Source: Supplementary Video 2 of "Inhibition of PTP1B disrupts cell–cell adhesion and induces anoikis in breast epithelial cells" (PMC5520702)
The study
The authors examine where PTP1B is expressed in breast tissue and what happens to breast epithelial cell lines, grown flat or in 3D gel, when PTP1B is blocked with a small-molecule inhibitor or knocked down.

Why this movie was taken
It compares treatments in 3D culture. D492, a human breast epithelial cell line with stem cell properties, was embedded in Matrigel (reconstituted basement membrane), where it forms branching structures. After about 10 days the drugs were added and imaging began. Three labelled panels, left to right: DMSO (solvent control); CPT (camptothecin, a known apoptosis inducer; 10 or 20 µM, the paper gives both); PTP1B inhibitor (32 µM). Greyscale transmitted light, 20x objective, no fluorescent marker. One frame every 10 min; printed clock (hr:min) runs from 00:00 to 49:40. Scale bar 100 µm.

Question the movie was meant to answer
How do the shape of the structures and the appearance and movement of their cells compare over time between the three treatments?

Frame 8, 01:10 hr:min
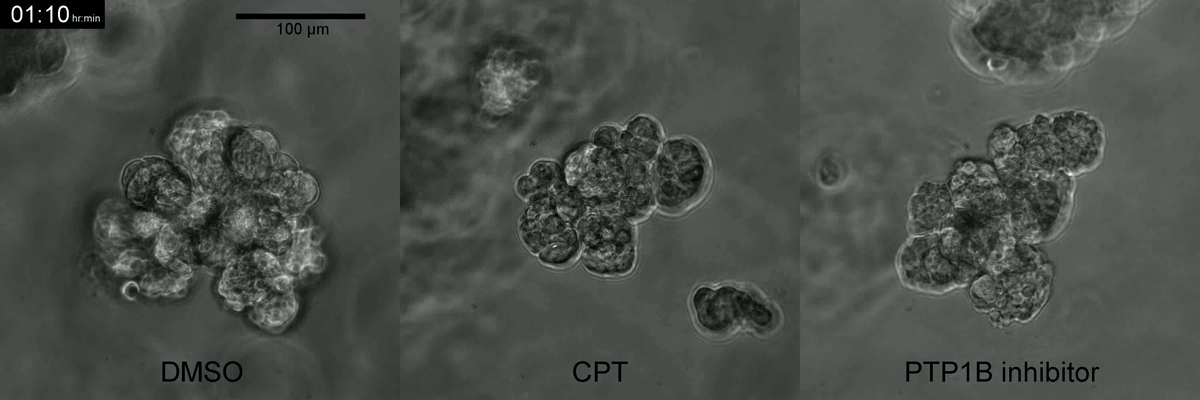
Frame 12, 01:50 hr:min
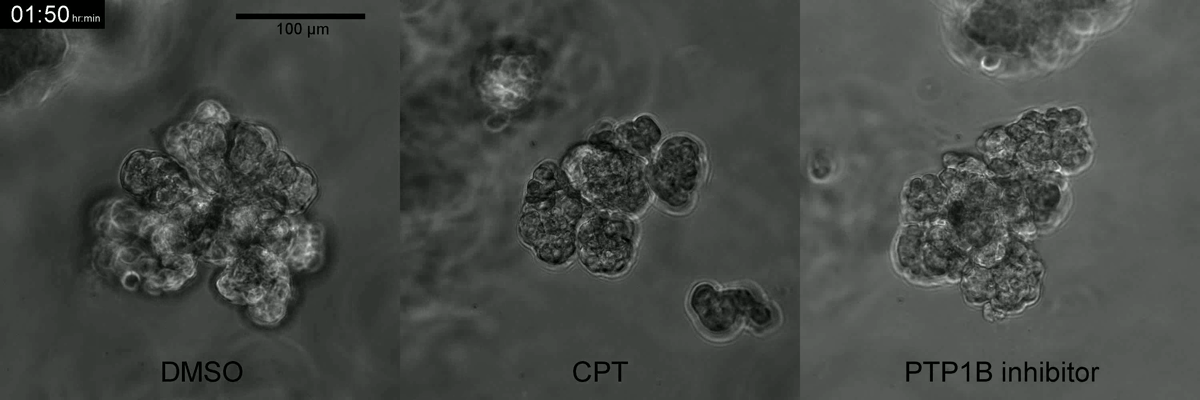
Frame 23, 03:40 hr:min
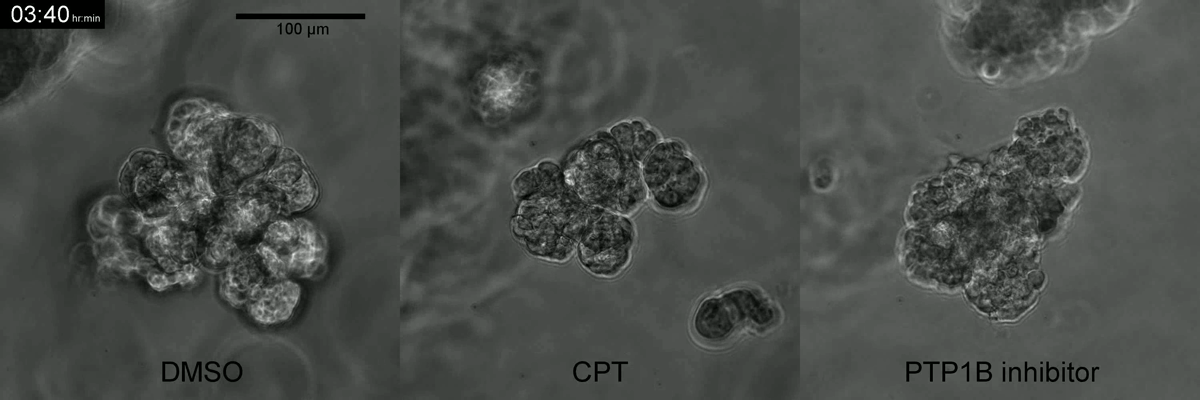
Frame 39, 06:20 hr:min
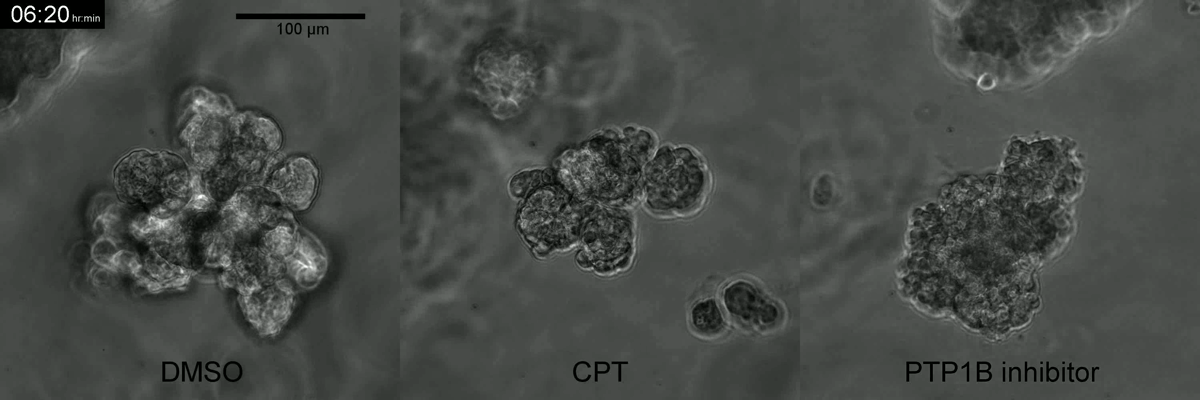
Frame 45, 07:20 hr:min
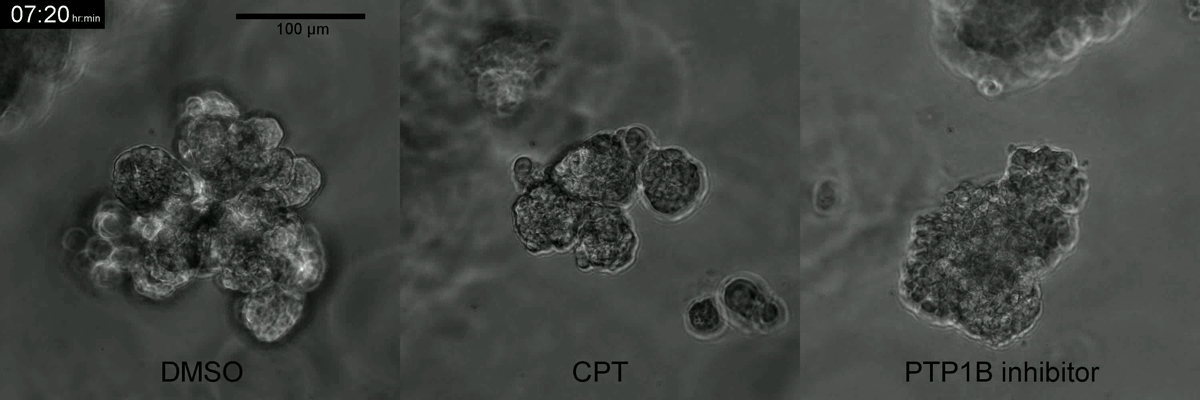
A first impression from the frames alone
Bud cohesion fails within about 2-4 h of the start of inhibitor imaging. Seen: the upper lobe margin becomes scalloped by 01:50, surface cells round from about 02:10, clefts fade by 03:40, and bud-scale reshaping nearly stops by 07:20. Established: PTP1B can associate with cadherin complexes and act on beta-catenin and on Src-family and integrin signalling. Inference: this speed fits a direct change in phosphorylation at junctions or in actomyosin better than slow loss of a survival programme, so loss of cohesion could come before, and even cause, later death. The notes report slower inhibitor effects in flat culture, which would make 3D junctions or matrix grip the sensitive step. Acute toxicity at 32 µM is a serious alternative.

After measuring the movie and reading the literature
Breast buds slow, merge and turn knobbly early
In a gel-grown breast cell structure given 32 µM of a PTP1B-blocking drug, movement halved and the gaps between buds closed within about 4 hours while the cells stayed together, but slowing alone also occurred with the comparison drug and the source paper already reports the loss of cell contact.

Tests that the causal claim needs were not possible: actin, junction, viability or caspase imaging in the first hours, washout, and PTP1B-null cells. One test that could be run came out against specificity. Motion fell by 4 h in 2 of 2 inhibitor structures and 0 of 2 DMSO structures, but also in 3 of 3 CPT structures. Slowing therefore cannot identify a PTP1B or adhesion effect.

What is seen is real but narrower than proposed. In the main inhibitor structure, motion drops from 1.27 to 0.65 µm per 10 min by hour 4 (also). Clefts close: outline solidity rises from 0.878 to 0.914 by hour 4 while DMSO becomes more lobed and CPT keeps its clefts. This is 1 of 1 measured structure. Rounded surface cells are visible by frames 12-20, and a blurred neighbour becomes beaded by about 6-10 h. Outline roughness and texture measures did not register early scalloping; bumps were present at frames 5-6; brightness drifted until frame 13. The stated onset of 01:10-01:50 should not be relied on. Inhibitor motion was also below control in the first hour, and bud-scale change partly returned at 16-30 h.

The buds merge into one knobbly mass that stays together. That suggests lost tension and bud identity more than complete loss of adhesion. The paper offers a plausible cause: F-actin staining disappears by 5 h in flat cells, inhibitory Src phosphorylation rises at 3 h, and treated 3D structures show weak F-actin and no cleaved caspase-3. Adhesion proteins were measured only at 48 h. That actin loss drives the merging is inference.

Acute toxicity is as likely. The dose is four times the stated IC50, flat cells without serum look lost at 32 µM, serum removes the effect, and knockdown only slows growth. The idea that 3D contacts are uniquely sensitive is not supported, as flat inhibitor cells also moved slowly from the start, though that field is blurrier and may differ at baseline.

The source paper already reports loss of contact and a 'grape-like' form from this movie, showing stills at 0, 24 and 48 h. The nearest other papers I opened concern p120ctn and SPRY2 and do not time a drug response in 3D. What remains is early timing in a single structure: a modest refinement. Replicate structures with a viability dye and live actin over the first 6 h would decide it.

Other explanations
Not mutually exclusive.
1) Acute off-target or energy toxicity at 32 µM, about 50%. For: dose is four times the stated 8 µM IC50; flat cells at 32 µM without serum look lost and serum removes the effect; siRNA is far milder; PI-positive, annexin-low cells at 16 µM and 48 h; slowing is shared with CPT. Against: bud-scale change returns at 16-30 h, so the structure is not simply dead at 7 h. No viability dye.
2) PTP1B-dependent phosphorylation change at cadherin junctions (the reader's inference), about 15%. For: Src change at 3 h. Against: buds merge; total beta-catenin unchanged; no junction phosphorylation measured.
3) Apoptosis first, about 5%. Against: no cleaved caspase-3 in treated structures at the end point. An earlier time was not tested.
4) Brightness/focus settling: explains part of frames 6-12; about 5% as a full account.
5) 3D junctions or matrix grip as the sensitive step, about 10%. Against: flat inhibitor cells also move slowly from hour 0, though that panel is blurrier and its dose is not stated.
6) Structure-to-structure differences for the merging, about 20%: one measured structure.

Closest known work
PMC5520702 (opened, the source and nearest): same cells, drug and phenotype; gives 3D stills at 0/24/48 h without early timing. What is left as new is the 2-4 h timing and bud merging in one structure. PMC2910720 (opened in part): p120ctn siRNA disrupts cell contacts in MCF10A and DU145 and increases motility; same loss of contact, opposite motion, genetic and flat. PMC3616012 (opened in part): SPRY2 knockdown in D492 3D gives larger, more complex branches; same model, different gene, opposite form. Abstract only: PMC11985701 (afadin loss weakens the E-cadherin-actin link), PMC12710801 (alpha-parvin in kidney buds, live), PMC8508995 (curcumin PTP1B inhibitors with ROS and cytotoxicity). No paper timing early 3D effects was found.

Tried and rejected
My earlier reading that CPT does not slow until about 12 h is rejected: it held for the main CPT structure's fall below 0.75 µm only, and all three CPT structures slowed by 4 h. Scripts without output or with an error were replaced by 9, 31, 32. Outline roughness and texture ratio failed to show early scalloping. Raw frame differences follow brightness. Search 35 on benzbromarone toxicity gave nothing usable, and the inhibitor's chemistry was not established. The claim that flat culture responds later holds for rounding but not motion.

